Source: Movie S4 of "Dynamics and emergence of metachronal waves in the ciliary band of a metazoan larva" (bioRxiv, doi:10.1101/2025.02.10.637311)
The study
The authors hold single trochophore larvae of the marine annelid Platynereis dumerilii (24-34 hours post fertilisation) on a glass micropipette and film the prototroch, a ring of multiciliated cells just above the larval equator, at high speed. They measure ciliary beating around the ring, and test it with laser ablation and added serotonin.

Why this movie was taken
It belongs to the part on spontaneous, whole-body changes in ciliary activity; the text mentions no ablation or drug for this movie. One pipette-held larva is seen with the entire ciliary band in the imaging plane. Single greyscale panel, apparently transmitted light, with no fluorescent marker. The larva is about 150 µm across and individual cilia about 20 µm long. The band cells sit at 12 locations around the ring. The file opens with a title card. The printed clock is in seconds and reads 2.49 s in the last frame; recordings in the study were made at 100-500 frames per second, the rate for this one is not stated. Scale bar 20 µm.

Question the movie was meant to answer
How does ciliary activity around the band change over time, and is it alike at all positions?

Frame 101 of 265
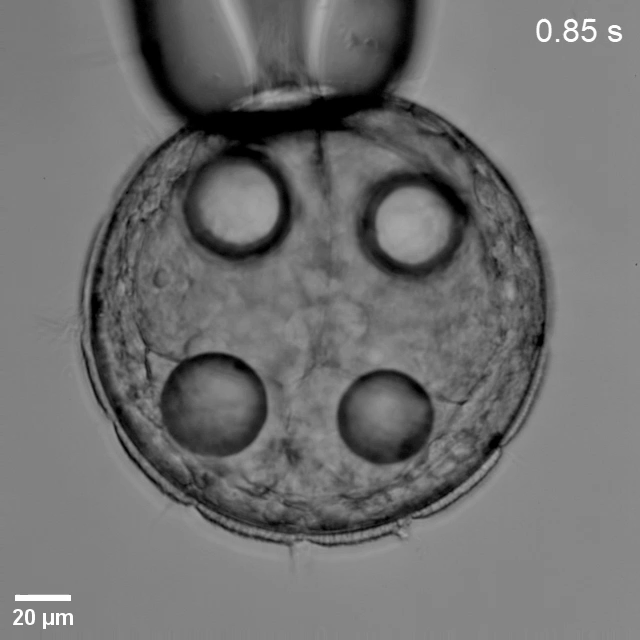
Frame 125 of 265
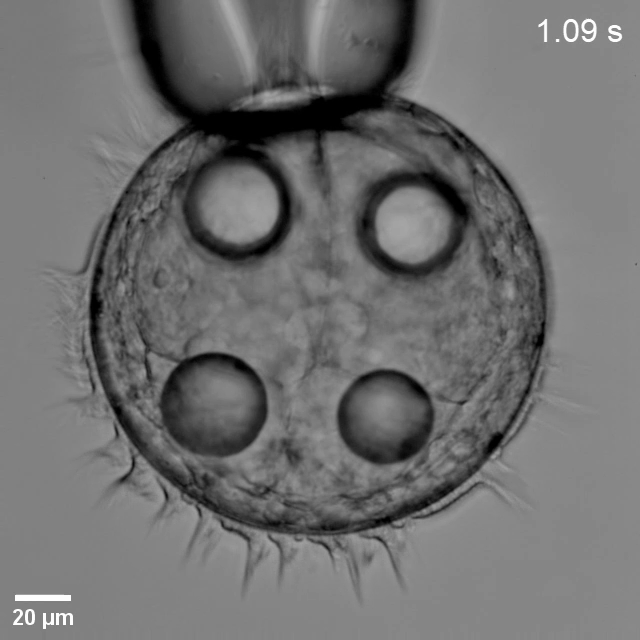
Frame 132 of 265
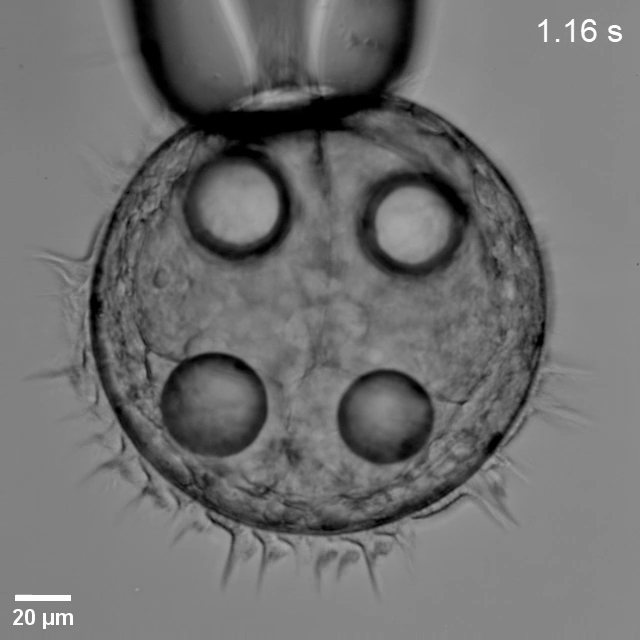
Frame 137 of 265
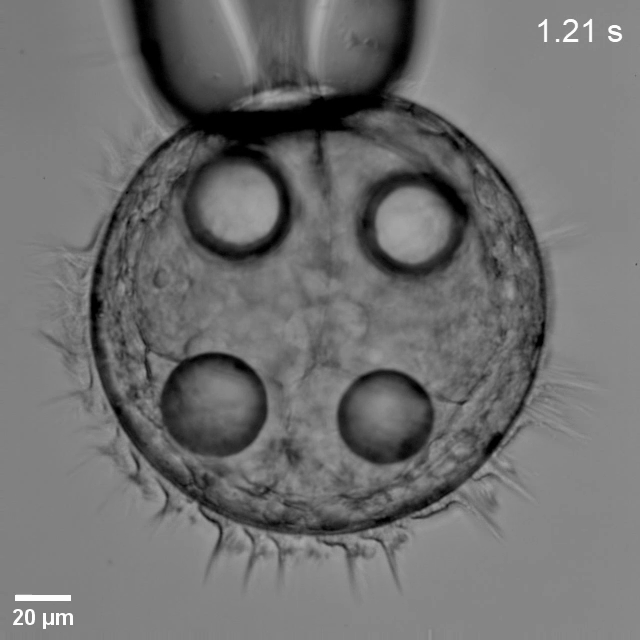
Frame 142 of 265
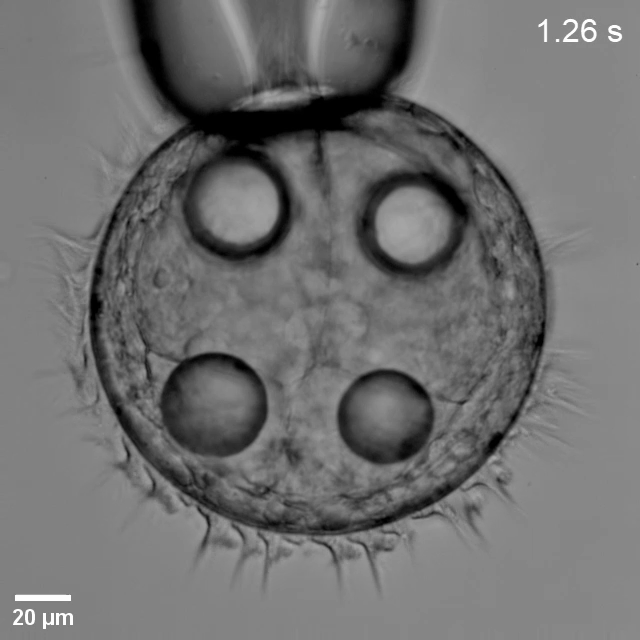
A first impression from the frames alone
Restart begins at cell borders while the middle of each cell stays closed. Seen: the first sustained tufts (about 0.86-0.98 s opposite the pipette and on the lower-fringed flank, from about 1.0 s on the orderly flank) rise at notches spaced about one band cell apart, beside rim that is still closed. Arrest is thus released unevenly within a cell. Inference: edge cilia may be less packed or less held down by neighbours, inhibition may fade first at one cell edge, or the notch cilia may belong to another cell or tier of the band.

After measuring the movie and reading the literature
Arrested cilia restart from one cell edge
In one pause of one worm larva, the swimming cilia restarted first at the upstream edge in 5 of 7 measurable cells while the middle of those cells stayed folded for 0.12-0.23 s more, which is a pattern the authors already report.

The needed tests of cause could not be run: the movie has no membrane label, no calcium signal and one focal plane, and no other movie holds a usable restart (0 of 3). What follows is one closure in one larva, with 7 of 12 cell positions measurable.

The band closes completely, each cell becoming a scallop of folded cilia. The notches between scallops are cell borders: eight of eight match minima in beating amplitude during later beating, six within about 1 degree and two within 5. This is the authors' own criterion.

Restart is uneven within cells. In 5 of 7 cells the first sustained lifting is close to the upstream border, and the middle stays folded another 0.12-0.23 s, one to two beats. The other two speak against a general rule: one starts near its middle, one nearer its downstream end and opens from both sides. Two of the five upstream-starting cells also gain an interior seed at about 0.7 of their width. Clustering at borders of either kind is not significant. The upstream version gives p=0.0047 at two thresholds, with direction chosen after the fact, and fails at the highest threshold (2 of 7, p=0.42), where the same five cells start at 0.16-0.31. The claim is therefore narrowed to 'near the upstream edge in most measured cells'.

In those five cells the front advances at 51-88 degrees per second, 0.7-0.9 of the subsequent wave speed and 0.5-0.8 of the speed before closure. A sixth cell has a faster upstream front and a reverse one. I infer, without test, that the front is the first wave crest entering a closed field, eased by a free upstream edge. An intrinsic gradient, one-way hydrodynamic coupling, subcellular release or row ownership remain open. SI Movie 2 shows a tuft beating alone at a lasered mid-cell site during arrest, but laser injury explains it as well.

The source paper already reports the finding. Its text says that in a subset of cells beating restarts upstream and propagates downstream; Figure 5 shows tufts beside closed scallops and plots within-cell slopes for five larvae, biased but variable. Its Discussion favours steric coupling with stroke tilt and argues against calcium gradients along a cell. An earlier Platynereis paper covers synchronous arrest and calcium-linked resumption; a model predicts synchrony seeded at an edge and spreading one way. Only the speed ratio and interior seeds are additional, from one event. The observation is partly confirmed, already published, and scored low.

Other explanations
(1) Intrinsic upstream-to-downstream gradient within the cell (authors: up to 10% higher frequency upstream at ablation gaps): fits the direction, not excluded; about 25%. (2) One-way hydrodynamic coupling seeded at an edge, as modelled in PMC10556628: fits the edge seed and direction, but that model orders cilia that already beat, whereas here folded cilia start to move; about 15%. (3) Subcellular fading of inhibition or calcium: authors argue diffusion along the cell is too slow; no calcium signal here; could explain interior seeds; about 10%. (4) First cilia belong to the other row of the cell pair: one focal plane cannot tell; about 10%. (5) Focus, compression or threshold artefact: under 5% for the tufts themselves, since upright cilia are visible beside a closed rim; the exact distance from the border does depend on threshold.

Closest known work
Nearest: the source preprint 10.1101/2025.02.10.637311 (opened; no PMC id): same movie, same phenomenon, quantified over closures and 5 larvae. Left as new: only the front-to-wave speed ratio and the interior seeds, from one closure. PMC5531833 (passages opened): Platynereis arrests are synchronous; beating resumes when calcium starts to fall; prototroch restarts 19 ms before paratroch. Differs: no within-cell order in the passages read. PMC10556628 (passages opened): theory in which synchronisation starts from a seed at the edge of a group of cilia and spreads one way; same edge-seed geometry, but simulated, hydrodynamic, and without arrest. PMC7017327 (abstract only): review of neuronal control of cilia.

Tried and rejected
Symmetric border clustering: not significant at threshold 5 (p 0.18-0.29; 0.096), significant only at threshold 2.5 (0.019) and absent at threshold 8 (0.58). Upstream 20% test: p 0.0047 at two thresholds, 0.42 at the third. SI Movie 2 arrest as an artificial-edge control: rejected, laser on and coarse sampling. SI Movie 1's early dip in frame difference: not a closure, cilia upright. Whole-cell straight-line slopes mislead in cells with two seeds (one came out negative, -0.34 frames/deg in cell 152-181), so fronts were fitted by segment; the segments were chosen by eye. The first wave-speed estimate assumed a 6-18 Hz band, doubtful in cell 181-208 whose spectrum peaks at 6-8 Hz, so it was repeated by shear fitting.

